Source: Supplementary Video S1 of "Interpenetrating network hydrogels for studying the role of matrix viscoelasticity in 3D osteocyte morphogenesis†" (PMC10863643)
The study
The authors culture mouse osteocyte-like IDG-SW3 cells in alginate-collagen hydrogels with different stress relaxation speeds and study cell shape and differentiation. Before embedding, the cells are pre-differentiated in 2D under osteogenic conditions for 14 days.

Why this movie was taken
It is part of the characterisation of the pre-differentiated cells in 2D, before any hydrogel work. Cells on day 14, attached in a collagen-coated flow channel, were loaded with the calcium dye Fluo-4 (brighter when calcium rises). The cell line also carries a Dmp1-GFP reporter, an early osteocyte marker, whose signal overlaps with Fluo-4, so a bright cell may be either. Confocal 12 µm stacks were recorded every 3 s for 5 min and shown as maximum projections: 1 min static baseline, then buffer flow giving a shear stress of 2 Pa. The movie opens with title and text cards. Playback timing and scale are not stated.

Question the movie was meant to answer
Does calcium signal in these cells change when fluid flow is applied, and if so, in which cells and when?

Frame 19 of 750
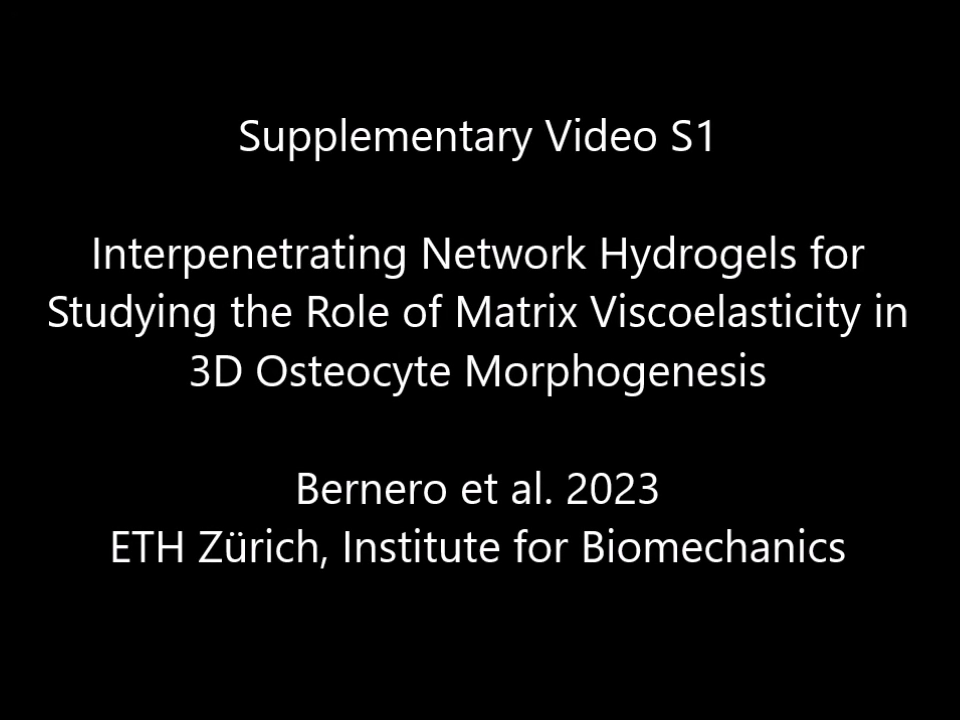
The system is a layer of IDG-SW3 cells, a mouse line that matures from late osteoblast toward osteocyte, here after 14 days of osteogenic culture. In bone, osteocytes sit in fluid-filled lacunae joined by canaliculi, and loading drives fluid past their bodies and processes. Work in other bone cell preparations suggests that this shear is sensed through integrin attachments, the glycocalyx and channels such as Piezo1. Calcium then enters from outside and is released from the endoplasmic reticulum through IP3 receptors, often amplified by ATP release and passed to neighbours by purinergic signalling or connexin 43 gap junctions. Pumps normally bring calcium back down within tens of seconds to minutes.

The experiment asks whether cells this mature still respond that way when still buffer begins to flow at 2 Pa. Fluo-4 should report a rise as rapid brightening. Dmp1-GFP reports commitment to the osteocyte lineage and should hardly change over five minutes, so a steadily bright cell may be expressing GFP rather than holding high calcium, and change over time is the more useful evidence.

The movie is still on its title card, so no cells are visible and their resting calcium, reporter expression and shape cannot yet be judged.

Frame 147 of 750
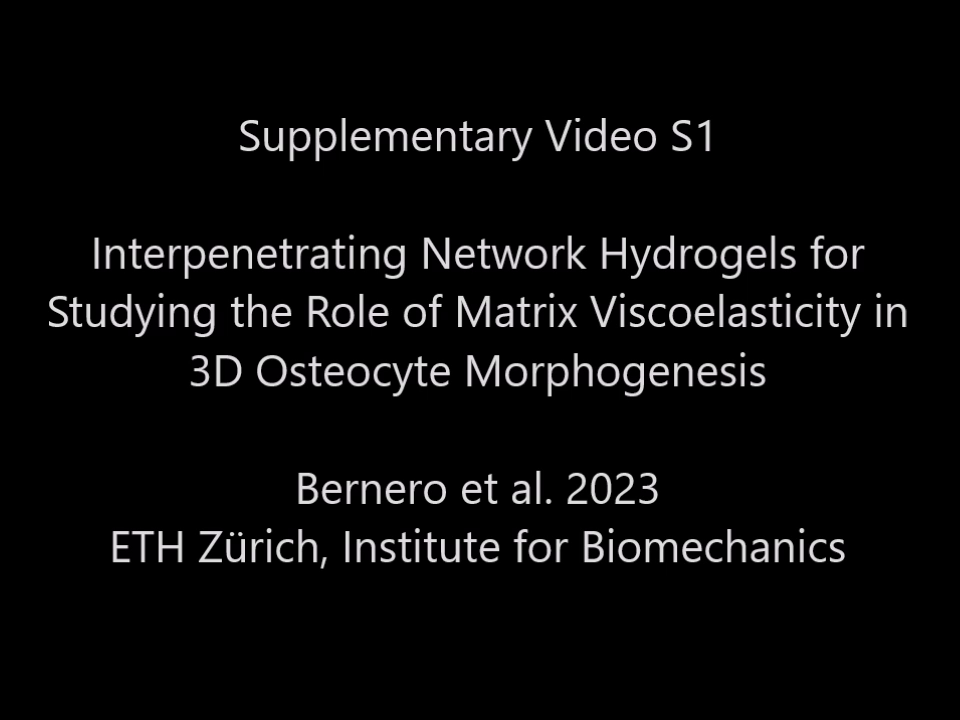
The cells are still not on screen: the title card is only beginning to fade, so this interval says nothing about their resting calcium, their Dmp1-GFP expression or any response to flow. Because the card is not part of the recording, the frames that have passed should not be counted toward the one-minute static baseline.

When the cells do appear, that baseline will matter for the reading. Osteoblasts and osteocytes in other preparations can fire occasional calcium transients without any applied load, so a single cell brightening under flow would be weak evidence of mechanosensing. Many cells rising together soon after flow starts, against a quiet baseline, would be much stronger.

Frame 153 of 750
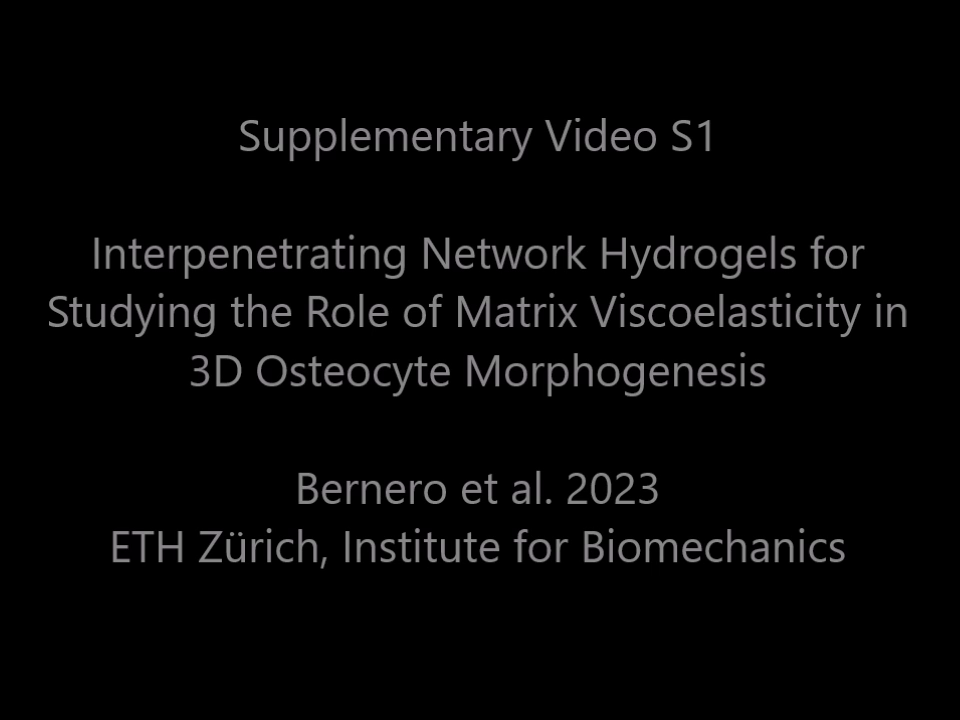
The IDG-SW3 cells are still out of view, because the title card is only fading further. The dimming belongs to the card and is not a fall in Fluo-4 or Dmp1-GFP signal, so nothing can yet be said about calcium in these cells, at rest or under flow.

One point will help once they appear. Fluo-4 reports calcium through a single intensity, with no second wavelength to correct for how much dye a cell has taken up or how thick it is. Resting brightness will therefore probably differ between cells for reasons unrelated to calcium, on top of any Dmp1-GFP. Each cell is best compared with its own static baseline. A strongly GFP-positive cell, likely one further along toward the osteocyte state, could also hide a modest calcium rise beneath its steady reporter signal, so a small apparent change there would not prove that it senses flow poorly.

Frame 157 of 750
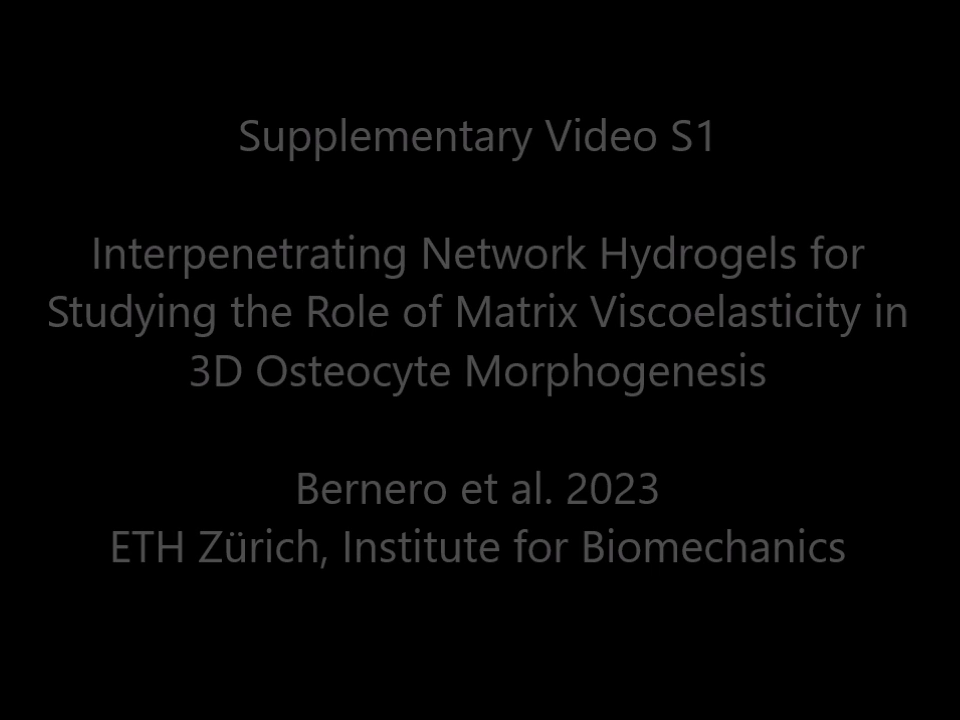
The IDG-SW3 cells have still not appeared. The title card has only faded further, so their resting calcium, Dmp1-GFP expression and response to shear all remain unknown, and neither the static baseline nor the flow period has begun on screen.

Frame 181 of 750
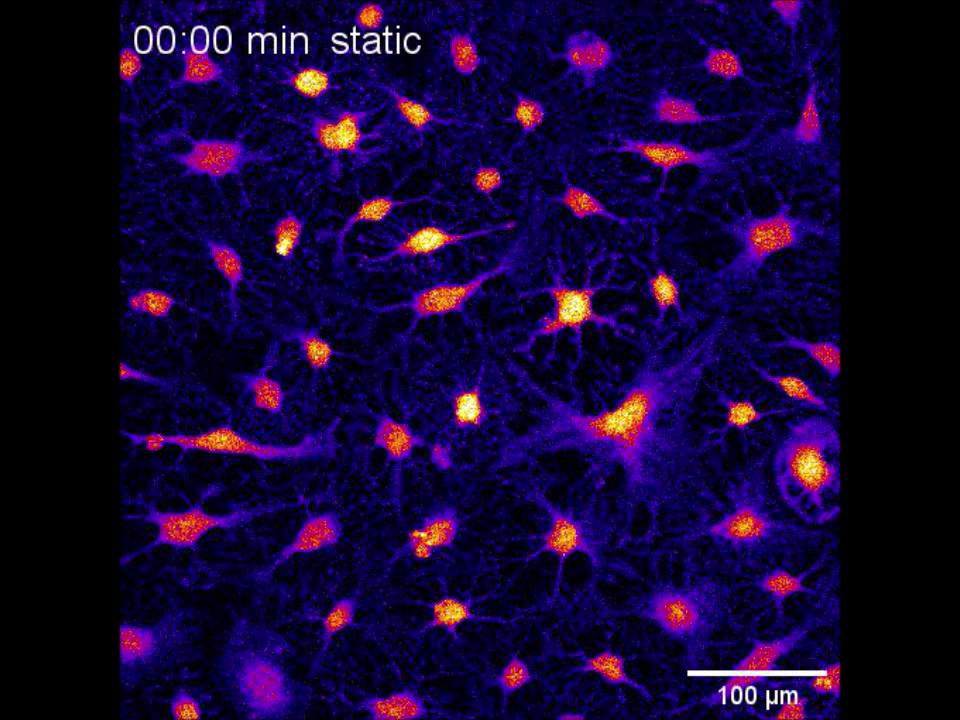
At rest, before any flow, the IDG-SW3 cells already form a population partway along the osteoblast-to-osteocyte transition. Many have compact bodies, roughly 15–30 µm across by the scale bar, with several thin, sometimes branched processes reaching toward neighbours, much like osteocyte dendrites. Others remain spindle-shaped or spread in broad sheets, and are probably less mature. A faint meshwork of fine extensions fills the spaces between bodies, so contact between cells is plausible, though gap-junction coupling cannot be seen.

The clock reads 00:00, static, so the bright cells owe nothing to shear. Their signal differs widely from cell to cell, and bright and dim bodies sit side by side, with no patch of neighbours lit together. Differences in Dmp1-GFP, dye loading and resting calcium could all contribute. Processes look dim probably because they are so thin, not because their calcium is low. One time point cannot show spontaneous transients; the coming minute can.

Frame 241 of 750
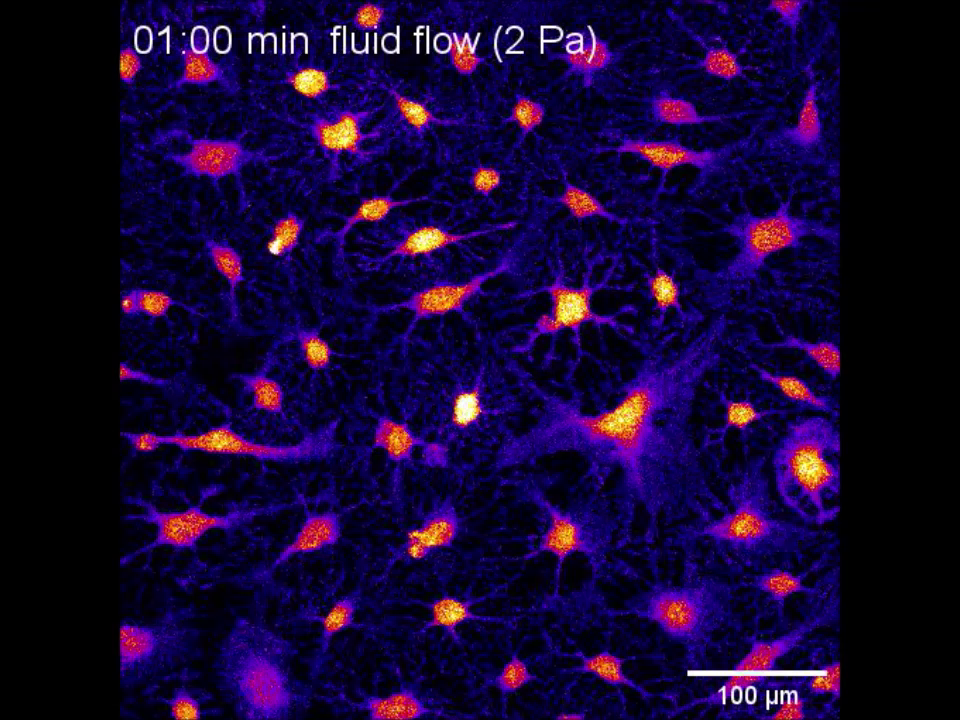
The cells are now under mechanical load but have not yet raised calcium as a population, although a few may be starting. Through all twenty time points of the static minute each cell kept its own signal, with no transient and no spread between neighbours. This quiet baseline makes the lasting brightness differences more likely to reflect Dmp1-GFP, dye loading or steady resting calcium than ongoing spikes.

In the first flow frame, small rounded lobes and bodies on or beside several cells are pulled about 5 µm or more in one direction, while most cell bodies shift by only a micrometre or two. This is probably drag on weakly attached blebs, fragments or cells that stand taller in the stream, with firm substrate adhesions holding the rest. Force is therefore reaching the cells.

A small rounded cell, a spindle-shaped cell in the lower half, the lobed cell and a compact central body are already slightly brighter than at any static time point, so calcium may be starting to rise in them within the first sampling step, although movement or a changed projection could contribute. The absence of a wider rise does not mean the cells are insensitive: in other bone cells calcium often takes seconds to rise after shear begins.

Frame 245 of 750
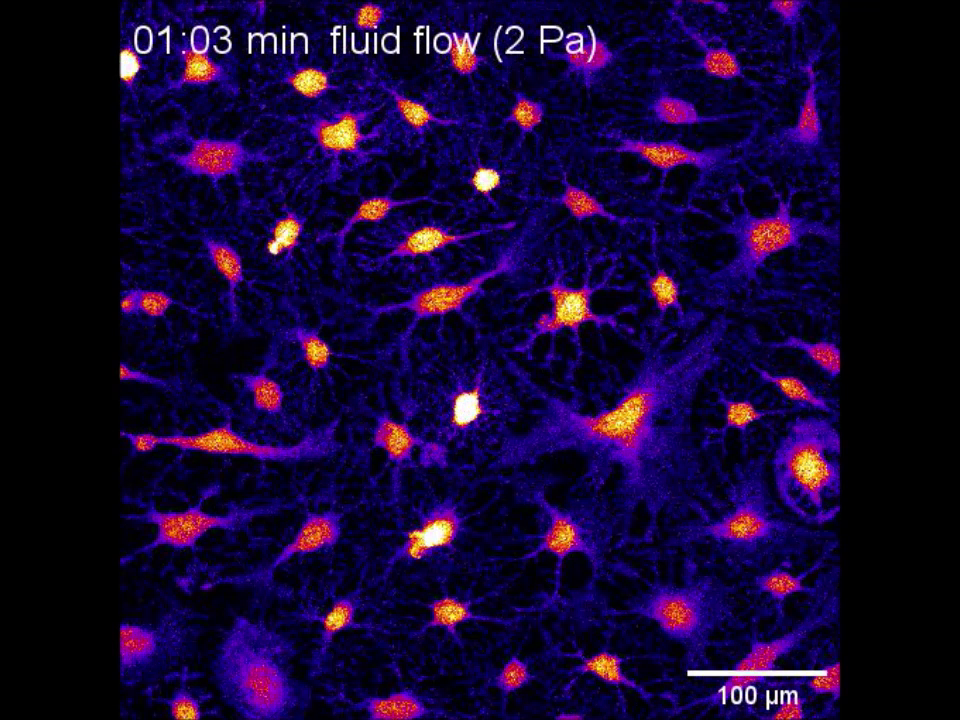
Calcium is now rising in a minority of the cells, within about three seconds of the first flow frame. A small rounded cell and one at the field edge go from moderate to saturated Fluo-4 signal in one time step, and a lobed cell brightens strongly through its body. Dmp1-GFP could not accumulate that fast, so this is almost certainly calcium, probably entry through mechanosensitive channels, such as the Piezo1 that flow-induced calcium rises need in other osteocyte-like cells [PMC6779475], boosted by store release.

The compact central body brightens further, and the body next to the displaced lobe brightens through its whole extent. That lobe was already very bright in the static minute, so its signal cannot be dated to the drag and gives no evidence that calcium spread inward from it.

Responders lie scattered among unchanged neighbours, which favours each cell sensing shear itself over a wave passed between cells. The many-branched dendritic cell barely changes, but a smaller branched cell near the lower edge and a spindle-shaped cell in the lower half have begun to rise, so shape alone does not predict an early response. Several of the strongest responders are compact or lobed, and may simply stand taller in the stream.

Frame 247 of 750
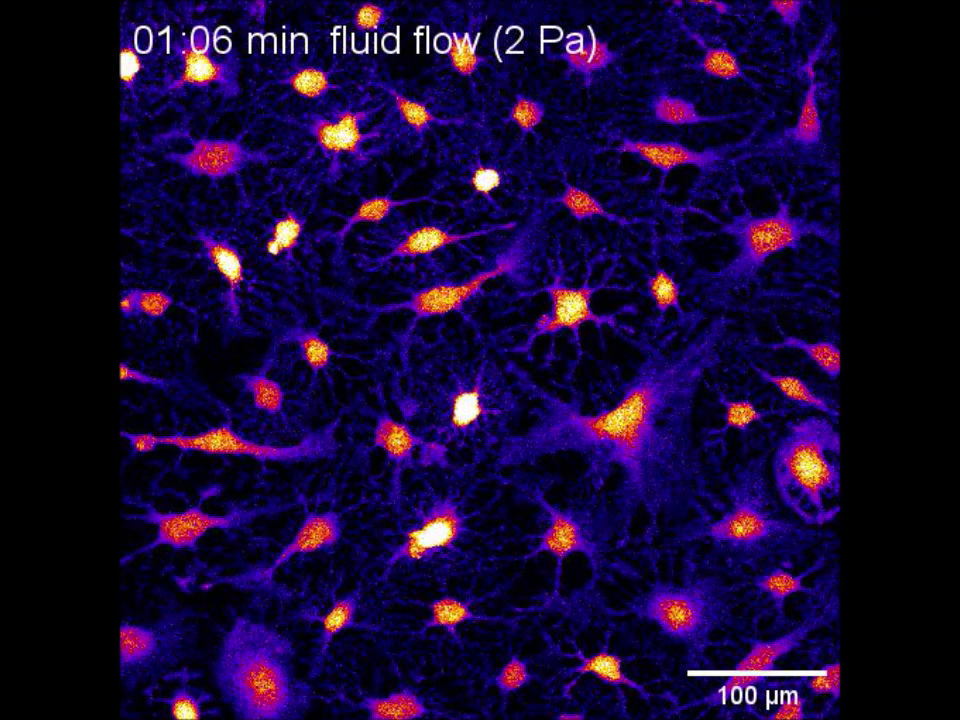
The calcium response is recruiting more cells, one by one, six seconds into flow. A spindle-shaped cell that was at moderate Fluo-4 signal at 01:03 is now near saturation through its body. One cell near the upper edge and one at the lower edge brighten strongly too, while the branched cell near the lower edge keeps climbing more gradually. Staggered onsets and slopes under the same flow suggest that cells differ in threshold or delay, perhaps through channel number, attachment or how readily their stores release calcium.

The first responders stay bright, so clearance has not visibly overtaken entry and release, although saturation hides whether the brightest are still rising.

The new spindle responder lies about 45 µm from the displaced-lobe cell, which rose a step earlier, so ATP or gap-junction signalling could have contributed. Yet other cells at similar distances barely change, and the lower-edge cell lies more than 100 µm from any earlier responder, so independent sensing still fits better. An elongated cell joining in also weakens the idea that mainly compact or lobed cells respond.

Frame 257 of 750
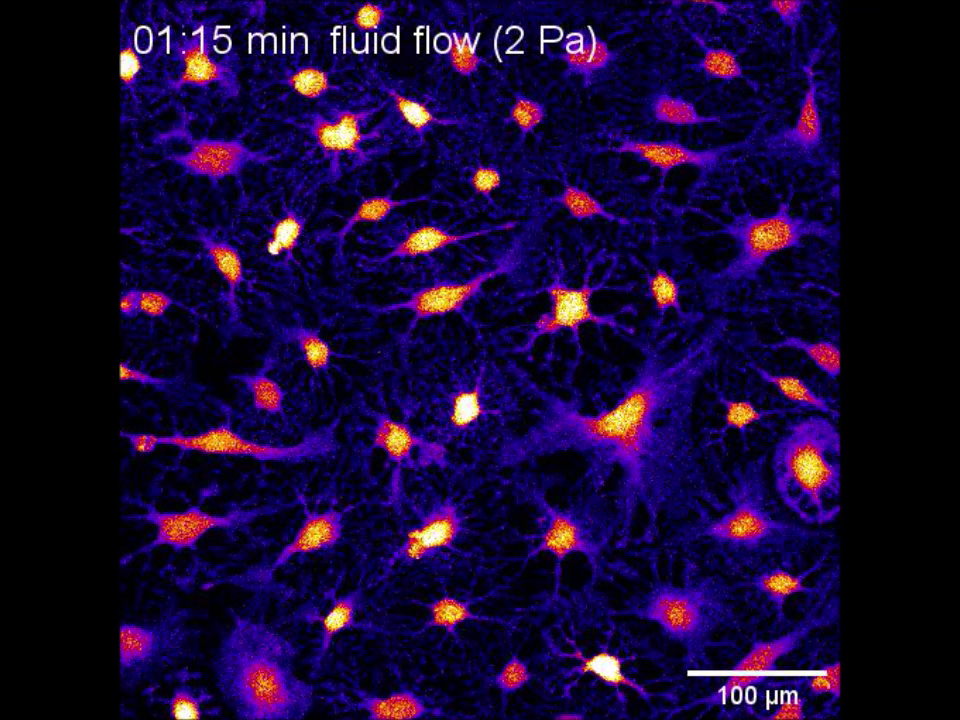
Early responders are now clearing calcium while other cells are still rising, so the layer is producing separate, staggered transients. The small rounded cell and the spindle-shaped cell, both at their peak near 01:06, have each fallen about halfway to rest by 01:15, and the lobed cell in the lower half is fading more slowly. These bodies hold position as they dim, so pumping into the endoplasmic reticulum and out of the cell, with channel closure, probably now outpaces release and entry. The reversal confirms a calcium signal rather than Dmp1-GFP. The displaced-lobe cell and the field-edge cell remain high, so recovery also varies.

The branched cell near the lower edge, climbing since 01:03, reaches saturation by 01:12, its process bases brightening too. A slow ramp followed by a jump could be entry through channels that then triggers store release. A spindle-shaped cell near the upper edge rises abruptly at 01:15, and several bodies elsewhere brighten more weakly, so the response is wider than its saturated cells. Branched cells can therefore respond, and from early on. This one lies roughly 150 µm from the nearest strong early responder, with quieter cells between, which again favours independent sensing.

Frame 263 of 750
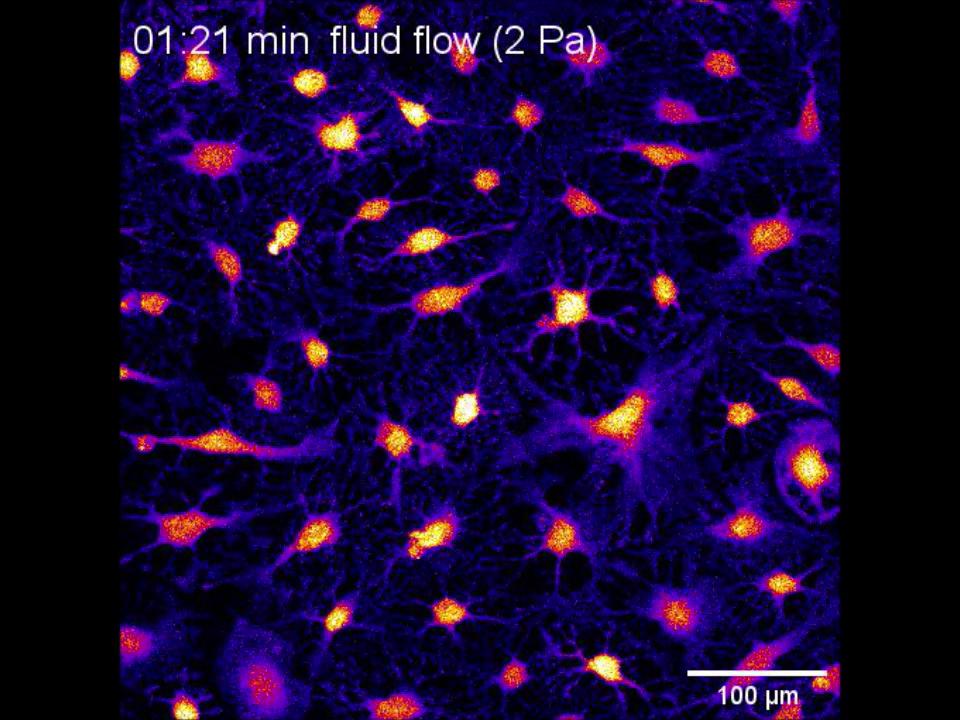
The layer is now moving into recovery: calcium is falling in most early responders while the last of the first round reach their peaks. The field-edge cell, saturated since 01:03, begins to clear, and the branched cell near the lower edge stays near saturation through 01:18 and is dimmer by 01:21. Two bodies that rose more slowly, an elongated one left of the lobed cell and a small branched one toward the lower right, crest at 01:18 and turn down, well below saturation. The late spindle-shaped cell near the upper edge dims only slightly. Because flow continues, signals are ending without removal of the stimulus. Channel inactivation, shut-off of IP3 receptors or partly emptied stores could each reduce supply while pumps clear calcium, but the movie cannot separate these.

The displaced-lobe cell, high until 01:18, finally falls through its body, yet its lobe stays as bright as it was before. The lobe may hold steadily high calcium, trapped dye or GFP, with little exchange through its neck.

The compact central cell has been fading slowly since about 01:06 and is still above its static level. Its brightness therefore includes a slowly clearing calcium rise on top of a high steady signal, which strong Dmp1-GFP could explain.

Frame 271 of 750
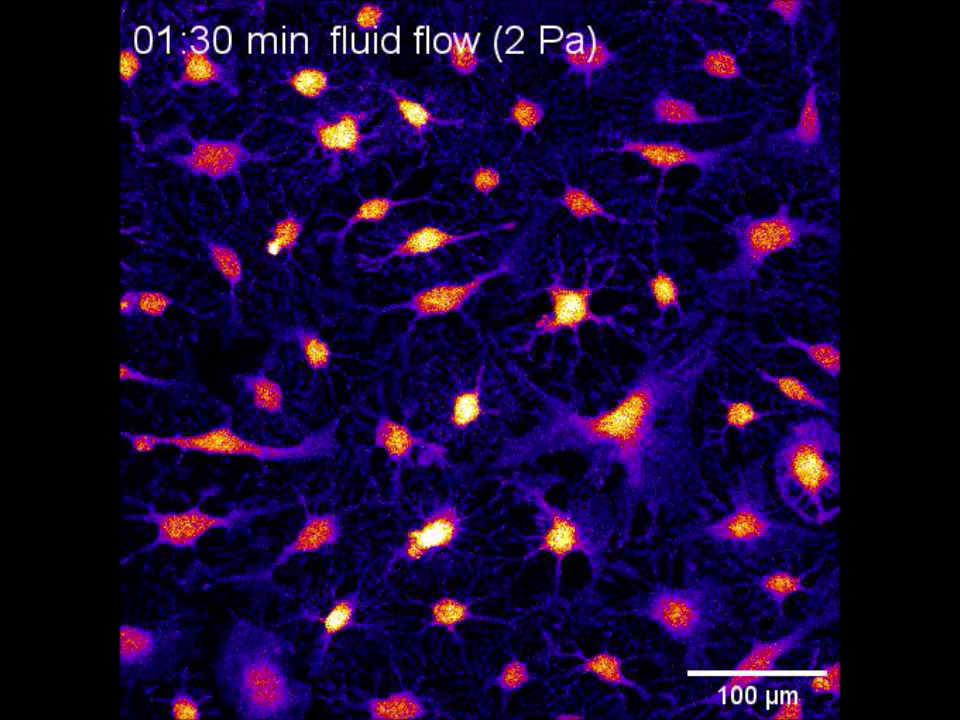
The layer is not simply winding down: some cells rise again while others keep clearing calcium, so the lull at 01:21 was brief. The spindle-shaped cell in the lower half, raised since the start of flow and higher at 01:15, dips and then jumps to saturation at 01:24–01:27 before dimming by 01:30. The lobed cell, which had only partly cleared, rises again from 01:24 and is near saturation by 01:27–01:30. Renewed rises under unbroken flow suggest that channels and stores had recovered enough to release again, perhaps through repeated IP3 receptor cycling. In MLO-Y4 osteocyte-like cells, repetitive spikes under steady 2 Pa flow depend on pumping calcium back into the endoplasmic reticulum [PMC10828510]. A branched cell beside the lobed one brightens more gradually, and one of its processes becomes clearer from 01:24.

These three cells, each about 90 µm from the next, rise close together in time, so ATP or gap-junction signalling could contribute. A nearer cell stays unchanged, however, which argues against a simple spreading wave.

The branched cell near the lower edge is back almost to rest. The displaced-lobe cell's body falls further while its lobe stays bright, and the compact central cell continues its slow decline.

